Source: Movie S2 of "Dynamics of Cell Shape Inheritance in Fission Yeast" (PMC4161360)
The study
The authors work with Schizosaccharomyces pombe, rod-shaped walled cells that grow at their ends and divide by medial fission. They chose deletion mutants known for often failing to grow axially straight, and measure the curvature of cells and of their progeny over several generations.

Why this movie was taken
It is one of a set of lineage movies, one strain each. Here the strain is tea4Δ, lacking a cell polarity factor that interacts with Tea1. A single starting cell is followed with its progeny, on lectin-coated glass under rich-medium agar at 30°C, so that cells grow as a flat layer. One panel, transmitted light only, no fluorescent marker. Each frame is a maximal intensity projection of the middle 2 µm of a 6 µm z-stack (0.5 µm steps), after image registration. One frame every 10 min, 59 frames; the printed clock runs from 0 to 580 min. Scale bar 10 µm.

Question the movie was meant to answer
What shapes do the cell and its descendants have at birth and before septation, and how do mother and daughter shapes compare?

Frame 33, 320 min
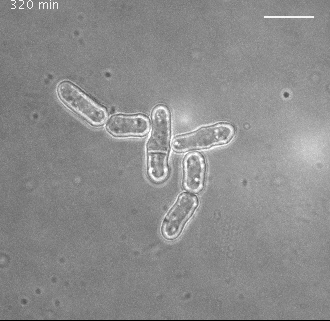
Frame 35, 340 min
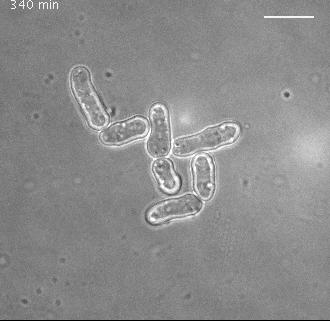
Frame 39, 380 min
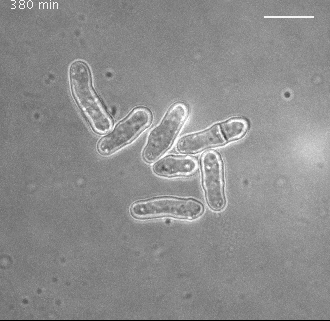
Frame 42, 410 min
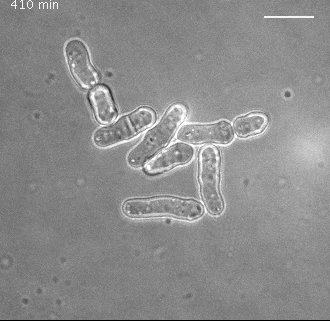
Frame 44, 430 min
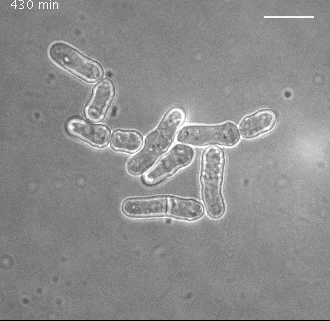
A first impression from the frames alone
Septa repeatedly form at flank irregularities, separating old misshapen wall from newer wall. At several divisions the cross-wall meets or lies beside a shoulder or concave flank. One daughter then keeps the broad or deformed part and the other gets slimmer, apparently newer wall. A simple explanation is one-ended growth: a cell that roughly doubles its length from one tip has its middle near the old-new wall boundary, and the nucleus places the ring there. A less ordinary possibility is that the division ring settles at a local change in width or curvature. Either way deformity, and probably wall age, would pass on as a block to one daughter, which bears directly on how sisters inherit shape.

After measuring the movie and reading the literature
Yeast cells divide off centre, not at bumps
In one family of polarity-mutant yeast the dividing wall showed no detectable preference for bumps on the cell's side; in all 13 cells with plainly one-ended growth it lay nearer the end that had not grown, mostly within wall the cell was born with.

First, what could not be tested: the wall carries no age label, no nucleus or ring is visible, and the shoulder test covers one lineage.

Fission yeast lacking Tea4 mostly grow from one end, and their sides carry shoulders and waists. The first reader saw cross-walls beside such features and suggested that they part old, misshapen wall from newer wall.

The pictures are real. But most cells have several shoulders, so a near-central septum is often close to one. In 22 dividing cells outlined before septation, the future septum site was no more irregular than the rest of the body (rank 0.45), and its distance to the strongest flank feature, 2.95 µm, matched random central positions, 2.92 µm (p=0.55, n=21). Halo limits this test, and a weak effect is not excluded. The older part is not generally the broader: the growing side was wider in 9 of 20.

Following cells from birth is more informative. Thirteen grew plainly from one end. In all 13 the septum lay nearer the static end, at 0.40 ± 0.04 of length; seven uncertain cells agree. It lay on the old-wall side of the estimated boundary in 10 of 13, which meets the reader's refutation condition that septa often cut old wall. Yet three cells fall on the new side, and in 7 of 13 the septum is within 1 µm of the boundary, which predicts position slightly better than the midpoint does (1.30 against 1.52 µm). So the reader's simple explanation, that the middle of a one-ended cell falls near the boundary, holds roughly. As a rule it fails: slope on birth length is 0.35, not 1, while division length is the better predictor (r=0.85). A fitted constant fraction errs by 0.5 µm, although the slope on length, 0.93, shows it is not strictly constant.

Wild-type septa depart from the midpoint by 0.027 of length (n=10), tea4Δ septa by about 0.08 (n=22). Other mutants were not measured.

The cause is untested. Loss of Pom1 from ends is plausible: in S. japonicus lacking Pom1, nodes shift to the non-growing tip in 27 of 34 cells. Misplaced nuclei would look alike.

The source paper already shows block inheritance of labelled wall and a bent cell dividing into two straight ones (Figure 2). I did not find the offset in the text read; Figure 3 and most supplements were not opened. What remains new is small: the direction and size of the offset in one tea4Δ lineage, from eye-read lengths.

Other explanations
1) The reader's simple explanation: a monopolar cell's middle falls near the wall-age boundary. Partly right. For: one-ended growth is seen; the septum is within 1 µm of the estimated boundary in 7/13 and the boundary beats the midpoint as predictor (1.30 against 1.52 µm). Against the boundary being what sets position: 10/13 lie on the old side, slope on birth length 0.35 and not 1, and cells are born at 0.58 of division length. As an approximate coincidence it stands; as a placement rule about 15%.
2) Ring settles at a local change of width or curvature. For: D1, D7, D13, D22 look so. Against: rank 0.45, p=0.46-0.72. The test could miss a weak effect. About 10%.
3) Halo or focus artefact. Shoulders persist over frames and move with the cell, so are real; single width differences under about 0.5 µm are not reliable.
4) Septum ingression makes the shoulder. Waists in D8, D13 and D22 precede the septum, so not generally.

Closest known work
PMC4161360 (source, opened): same strain; wall inherited as blocks. Left over: where the septum lies relative to shoulders and to the growing end.
PMC4425460 (opened in part), nearest for the offset: S. japonicus pom1Δ cells, mostly monopolar, have division nodes displaced towards the non-growing tip in 27/34 and divide unequally in 11/14. Same direction; differs in species and gene. Left as new: the size and direction of the offset in S. pombe tea4Δ.
PMC3475658 (opened in part): monopolar growth of tea1Δ and tea4Δ sisters, and Tea1/Tea4 directing the division plane away from ends; no offset in the passages seen.
PMC5863765 (opened in part): tip complex and cell shape both contribute to ring position; its references list Padte 2006 and Celton-Morizur 2006, which I recall as describing off-centre septa in S. pombe pom1Δ. I could not open those; they may contain tea4Δ.
PMC4547846 (opened): only a citation.

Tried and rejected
Threshold segmentation failed on touching cells. The first outline jumped between halos and was stiffened. Rank and nearest-feature tests found no link to shoulders. Old part as the broad part rejected (growing side wider in 9/20). Birth tip as the sole predictor rejected (slope 0.35). My own stronger claim that the shorter daughter is always wholly old wall was dropped: 3 of 13 cells go against it. D9 left out of the distance and wall-age tests because tracking failed; D21 because no septum was clear; founder D1 has no birth frame. pom1Δ and tip1Δ offsets not measured.

